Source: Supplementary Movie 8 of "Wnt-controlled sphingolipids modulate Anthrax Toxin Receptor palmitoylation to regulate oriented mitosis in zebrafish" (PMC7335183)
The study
The authors ask whether membrane lipids called sphingolipids, and the enzyme Sptlc1 needed to make them, have any role in how dividing epiblast cells are oriented in the zebrafish gastrula. They compare mutants, morpholino-injected embryos and controls.

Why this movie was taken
The file has no descriptive caption. From the order of the movies it is most likely the control-morpholino embryo (3-nucleotide mismatch of the sptlc1 morpholino), but this is not certain; a neighbouring sptlc1 condition is possible. Live dorsal epiblast cells at shield stage (about 6 h post fertilization) carry the histone marker H2A.F/Z:GFP, which labels chromatin (grey), so nuclei and separating chromosomes are visible. Single panel, confocal z-stacks, animal pole up, animal-vegetal axis vertical. Orange double-headed arrows were added by the authors to mark division axes. Methods give 2 min between stacks and about 2-3 h of imaging; no clock or scale bar is visible in the frames supplied.

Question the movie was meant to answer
How are the division axes of the epiblast cells distributed relative to the animal-vegetal axis?

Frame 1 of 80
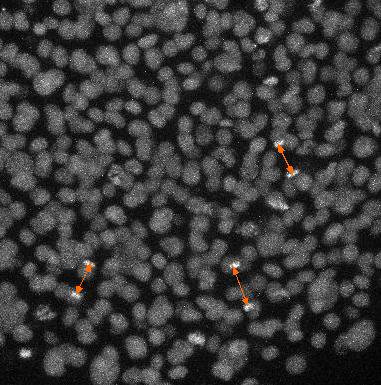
The dorsal epiblast at shield stage is a sheet of closely packed cells that keep dividing while gastrulation begins to move and reshape the tissue. A cell's spindle sets where its two daughters go: astral microtubules reach the cortex, where dynein-based motors pull and turn the spindle. Earlier zebrafish work found that these divisions tend to align with the animal-vegetal axis, through Wnt/planar polarity signalling and, downstream of the anthrax receptor Antxr2a, RhoA and a formin. Sptlc1 is part of the enzyme that starts sphingolipid synthesis, so the study asks whether membrane lipids help set up that cortical machinery. This embryo is probably the control-morpholino one.

The tissue is dividing asynchronously. Most nuclei are in interphase, with H2A.F/Z:GFP spread through rounded, dim chromatin. Three cells are in late anaphase or telophase, each with two compact, bright chromatin masses already well separated. Their marked axes all lie roughly 20 degrees from the animal-vegetal axis, tilting to either side, which fits a bias along it, but three divisions cannot establish a distribution. A few other compact, bright chromatin masses without arrows are probably mitotic too. The larger, dim profiles could be enveloping-layer nuclei or several nuclei overlapping in depth.

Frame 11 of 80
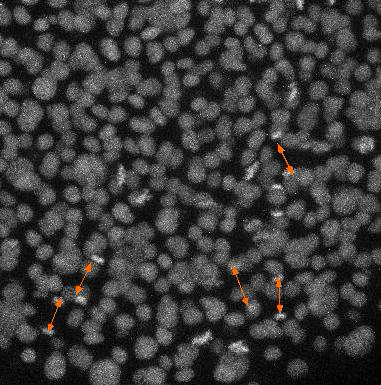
The epiblast keeps dividing asynchronously, and one cell shows how its division axis is laid down. Next to the lower-left daughter pair, its loosely condensed chromosomes gathered into a plate lying across the future axis, then split, and the two sets moved apart about 20 degrees from the animal-vegetal axis. The plate already predicted this direction, so the spindle was probably oriented by metaphase, before anaphase elongation. A plate in the right half of the tissue also split, almost exactly along the axis, though it is not yet marked; this confirms that some unmarked bright masses were mitotic. A further marked pair is nearly parallel to it.

The first three pairs are leaving mitosis at different rates: the central pair has largely decondensed into rounder, dimmer nuclei, while the lower-left pair stays compact. All five marked axes favour animal-vegetal alignment. However, at least one new plate stands nearly along that axis, so its cell would divide across it unless the spindle turns.

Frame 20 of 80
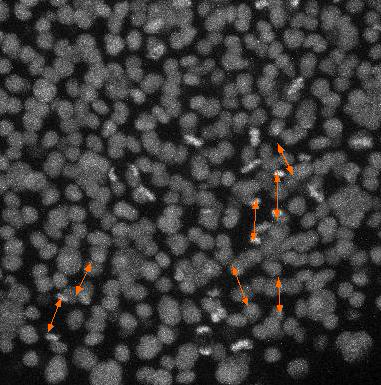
The epiblast cells are still adjusting their spindles during metaphase, so a plate predicts the division axis only late, near anaphase. In the early Xenopus gastrula epithelium, too, spindles rotate within the plane until anaphase begins (PMC3332010). One plate in the right half swung from steep to roughly 30 degrees off perpendicular to the animal-vegetal axis, bringing its spindle closer to that axis; it has not yet split. A tilted plate near the vegetal edge levelled, and its chromosomes then separated nearly along the axis. Uneven dynein pulling on astral microtubules probably drives these turns, though rotation of the whole cell could contribute.

Turning does not always favour the axis. Left of centre, one plate swung about 75 degrees in 20 minutes, passing through the level position that would have aligned its spindle and out the other side. The plate beside it that stood along the axis stayed upright, then split sideways, so that cell is dividing across the axis. It carries no arrow yet, so the two newly marked pairs, both nearly parallel to the axis, make the arrows alone look more uniform than the tissue is. Several other cells have condensed into plates of varied tilt, while older daughters decondense.

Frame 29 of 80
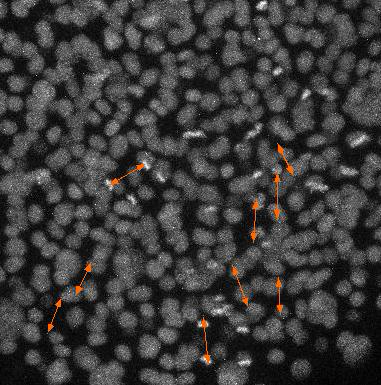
The epiblast cells keep turning their spindles, and the sideways division shows that turning can continue after the chromosomes part. Its daughter chromatin lay almost perpendicular to the animal-vegetal axis, but as the sets moved apart the line between them swung to about 60 degrees from it, so "across the axis" was an early-anaphase reading. Unequal cortical pulling on the elongating spindle could do this, as could rotation or displacement of the dividing cell by its neighbours.

The right-half plate that had swung earlier has split a little over 30 degrees off the axis, as its tilt predicted. Two more plates are turning favourably: one has levelled, putting its presumed spindle near the axis, and an upright one has tipped to roughly 45 degrees.

Alignment is not universal. A division beside the newly marked oblique pair and another farther toward the animal pole have both separated about 50 degrees off-axis, still unmarked. In the second, the single steep plate broadened and gave both sets, so its spindle never reached the axis. Near the vegetal edge, a newly marked pair and its unmarked neighbour lie nearly parallel to the axis.

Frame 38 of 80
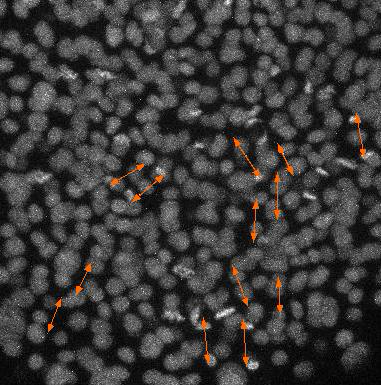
Several epiblast cells have gone from metaphase to separated chromatin over roughly 18 minutes, and their final plates largely predicted the division axes. The level plate centrally split about 7 degrees from the animal-vegetal axis. The tilted one near the lateral edge split about 8 degrees off it, after turning slightly closer. Another in the right half kept its tilt and split nearly 30 degrees off, about 40 minutes after its chromatin first became compact. The plate that had tipped to 45 degrees probably split too, but a condensing neighbour obscures it.

One unsplit plate near these rocked back and forth without settling, as expected if opposing cortical pulls on the spindle fluctuate until anaphase. A tilted vegetal plate is also still unsplit, after a similar time.

Eleven of 13 arrows now lie within about 34 degrees of the axis. The two exceptions, 50-60 degrees off, are adjacent and nearly parallel, so they may share a local shape or tension cue, or coincide by chance. The 50-degree division nearer the animal pole has separated fully yet carries no arrow, so the arrows understate how many divisions miss the axis.

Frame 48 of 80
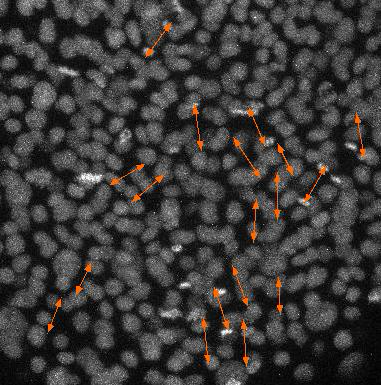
The epiblast cells are mostly settling on divisions near the animal-vegetal axis, including cells whose spindles had not been stable. The tilted vegetal plate split about 17 degrees off, as its tilt predicted. The division hidden by its neighbour is now marked about 23 degrees off, closer to the axis than its earlier 45-degree plate implied, so its spindle probably turned again around anaphase. Near the lateral edge, a shifting plate, probably the one that was rocking, has split about 25 degrees off, almost parallel to the newly marked division beside it. This fits a spindle that fluctuates until anaphase fixes its direction, and perhaps a shared local cue.

Two cells are starting far from the axis. A vegetal plate that stood nearly upright has tipped to about 25 degrees off level, a turn of some 50 degrees toward alignment. Left of centre, newly condensed chromatin has gathered into a plate that stands along the axis, so it would divide across it unless it turns.

An unmarked vegetal pair also parted near the axis, while a plate vegetal to it remains unsplit. Five arrows are new, the widest about 37 degrees off, so 16 of 18 now lie within that range. The bias holds, but without a paired Sptlc1-deficient embryo it cannot show whether sphingolipids contribute.

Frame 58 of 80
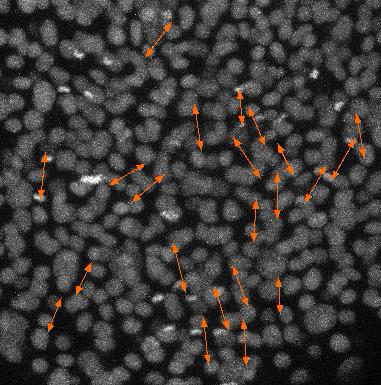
The epiblast cells convert most of their plates into divisions near the animal-vegetal axis, in part by turning steep ones. The vegetal plate that had been upright finished turning to within about 10 degrees of level, then split about 8 degrees off-axis; the plate beside it split about 15 to 18 degrees off. Left of centre, the plate that stood along the axis has swung to roughly 30 degrees off level over about 20 minutes. Cortical pulling probably drives both turns.

Beside the left edge, a roughly level chromatin mass gave two sets within about 4 minutes. They moved apart for several more minutes and then slowed, ending about 5 degrees off-axis, as expected if spindle elongation drives the fast phase. The level plate in the right half also split about 5 degrees off.

Two neighbours toward the animal pole parted about 22 and 31 degrees off, tilting the same way, which again could reflect a local cue; a right-half pair is near 37 degrees. All three remain unmarked. With four new arrows, 20 of 22 lie within about 37 degrees.

One large plate beside the off-axis pairs has been nearly level for about 25 minutes and is still unsplit. Alignment alone therefore does not trigger separation. Other cells here also stay condensed for about 40 minutes, so its wait is probably the normal length of mitosis in this embryo.

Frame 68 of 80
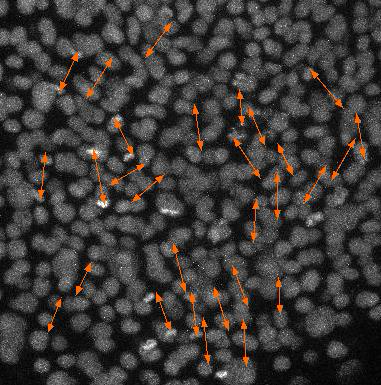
The epiblast cell whose plate had waited beside the two off-axis pairs has now entered anaphase, apparently without needing to turn first. Its nearly level plate parted within about 4 minutes. The chromatin sets moved apart for roughly 10 minutes in all, then stopped about 10 degrees from the animal-vegetal axis, as expected once spindle elongation ends. From first compact chromatin to anaphase it took about 36 minutes, no longer than its neighbours.

The neighbour whose plate had swung down from upright also divided, about 27 degrees off, so its turn converted a crosswise spindle into a moderately aligned one. It tilts opposite to the earlier 50-60 degree pairs, which weakens the idea of a shared local cue: any such cue was brief or confined to those two cells.

Five of the seven new arrows mark divisions already noted, including the right-half pair, now about 41 degrees off. With these, 27 of 29 marked axes lie within about 41 degrees, so the bias persists though it remains broad.

Division continues. A central, nearly level plate has stayed unsplit throughout this interval, while a tilted plate near the vegetal edge and newly condensed chromatin in the right half have yet to commit to an axis.

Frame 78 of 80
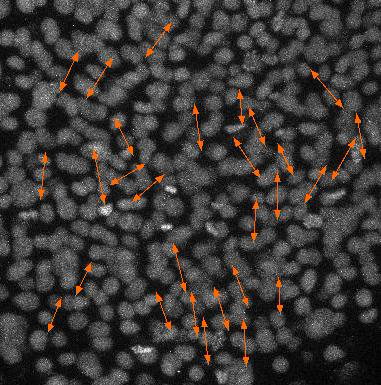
The epiblast cell with the long-standing central plate has now divided along the animal-vegetal axis. Its chromatin parted within about 4 minutes, moved fast and then slowed, ending roughly 6 degrees off-axis, as its nearly level plate predicted. It had been compact for about 38 minutes, the usual time here. Beside it, a cell's chromatin stood steeply, blurred, and then apparently gave two sets lying near the axis, so its spindle may have turned as anaphase began.

The tilted plate near the vegetal edge has levelled but not split, probably because cortical pulling turned its spindle toward the axis. Farther right, loosely condensed chromatin is still uncommitted, while a neighbour has formed a plate tilted about 20 degrees. Two other cells, near the left edge and among the upper right marked pairs, have gathered chromosomes into nearly level plates, presumably with spindles near the axis.

Recent daughters are decondensing, including those of the large level plate that split earlier. No arrows were added, so 27 of 29 still lie within about 41 degrees: a clear but broad bias. Whether it depends on sphingolipids needs the Sptlc1-deficient comparison.

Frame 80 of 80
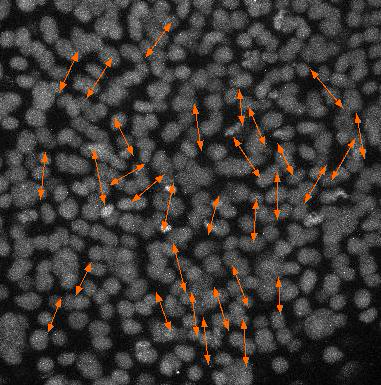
The epiblast reaches the end of the movie still dividing and still biased toward the animal-vegetal axis. Two added arrows mark divisions already separated: the central cell, about 12 degrees off by its arrow (nearer 6 by its chromatin), and its neighbour at about 14 degrees, whose chromatin parted only minutes earlier. With these, 29 of 31 marked axes lie within about 41 degrees.

Unsplit spindles remain mobile. The plate among the upper right marked pairs has tilted from about 15 to 30 degrees, taking its presumed spindle away from the axis, while its more lateral neighbour's has become more level but ragged. The levelled vegetal plate has suddenly become rounder and dimmer after about 40 minutes of condensation. Other cells here looked the same just as their chromosomes began to part, so it is probably entering anaphase, though a spindle tipping out of the imaging plane is not excluded.

The movie shows a clear, broad bias, with final direction often settled near anaphase. If this is the control, sphingolipid dependence would appear as more scatter when Sptlc1 is reduced; this embryo alone cannot test it.

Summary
The dorsal epiblast of the shield-stage gastrula is a crowded sheet of asynchronously dividing cells. Known astral-microtubule and cortical-motor machinery turns each spindle, so the chromatin plate and then the separating sets reveal its direction. At the stated 2 min per stack, the movie spans about 158 min.

By 20 min, a cell had condensed its chromosomes into a plate and split them about 20 degrees from the animal-vegetal axis. Plates turned before anaphase throughout: one swung about 75 degrees past alignment by about 36 min, while two that stood upright at about 74-90 min turned 50 degrees or more toward it before splitting. One sideways division kept turning as its sets parted. By 74 min, two adjacent divisions were marked 50-60 degrees off-axis, and a third, about 50 degrees off, had split without ever being marked. From 94 min onward, most divisions fell near the axis. Most cells followed closely stayed condensed for about 35-40 min; chromatin sets then usually parted within about 4 min, moved apart quickly and slowed, and daughters decondensed. At the end, cells were still dividing, 31 axes were marked, and at least one unsplit plate was still changing tilt.

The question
The division axes cluster around the animal-vegetal axis, with a broad spread. By frame 80, 29 of 31 marked axes lie within about 41 degrees of it, and their median is roughly 20 degrees; random in-plane axes would centre on 45. The two marked exceptions lie 50-60 degrees off, and adding the unmarked 50-degree division barely changes the median.

For this embryo's distribution the answer is fairly clear: three arrows in frame 1 only hint at it, while frames 48, 68 and 80 establish it. The arrows were chosen by the authors, omit at least one off-axis division, and show only in-plane direction. On the role of sphingolipids this movie alone is silent. In the same paper's series, movies 7 and 9 show scattered arrows (medians near 45-50 degrees) and movie 6 a clustered set (about 15), so this embryo resembles the aligned kind and a control is plausible; the treatments are not captioned, so that remains an inference.

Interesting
1. One division swung from nearly perpendicular to about 60 degrees off-axis after its chromatin parted. In Xenopus gastrula epithelium, planar spindle rotation stops once anaphase begins (PMC3332010), so this late turn is unexpected. Cortical pulling may still steer the spindle in anaphase, or neighbours may rotate the cell. I am fairly sure of the turn, not its cause. Imaging spindle poles and membranes every few seconds, with dynein inhibited acutely, would separate these.

2. Cells spend a similar time, about 35-40 min, from compact chromatin to anaphase, whether their plates stay level or swing from upright. Mitotic timing may therefore run independently of spindle alignment, rather than a checkpoint waiting for it. I am moderately sure, from a dozen or so cells. Measuring this interval against final angle in many cells, with Mps1 inhibition to shorten it, would show whether less time worsens alignment.

3. The ten marked axes in the most vegetal part of the field all lie within about 24 degrees, while those toward the animal pole spread wider. Orienting cues may be stronger near the margin, where planar polarity or tension could differ. Confidence is low, given few cells and embryo curvature. Three-dimensional axis maps from several embryos, with local ablation to measure tension, would test it.

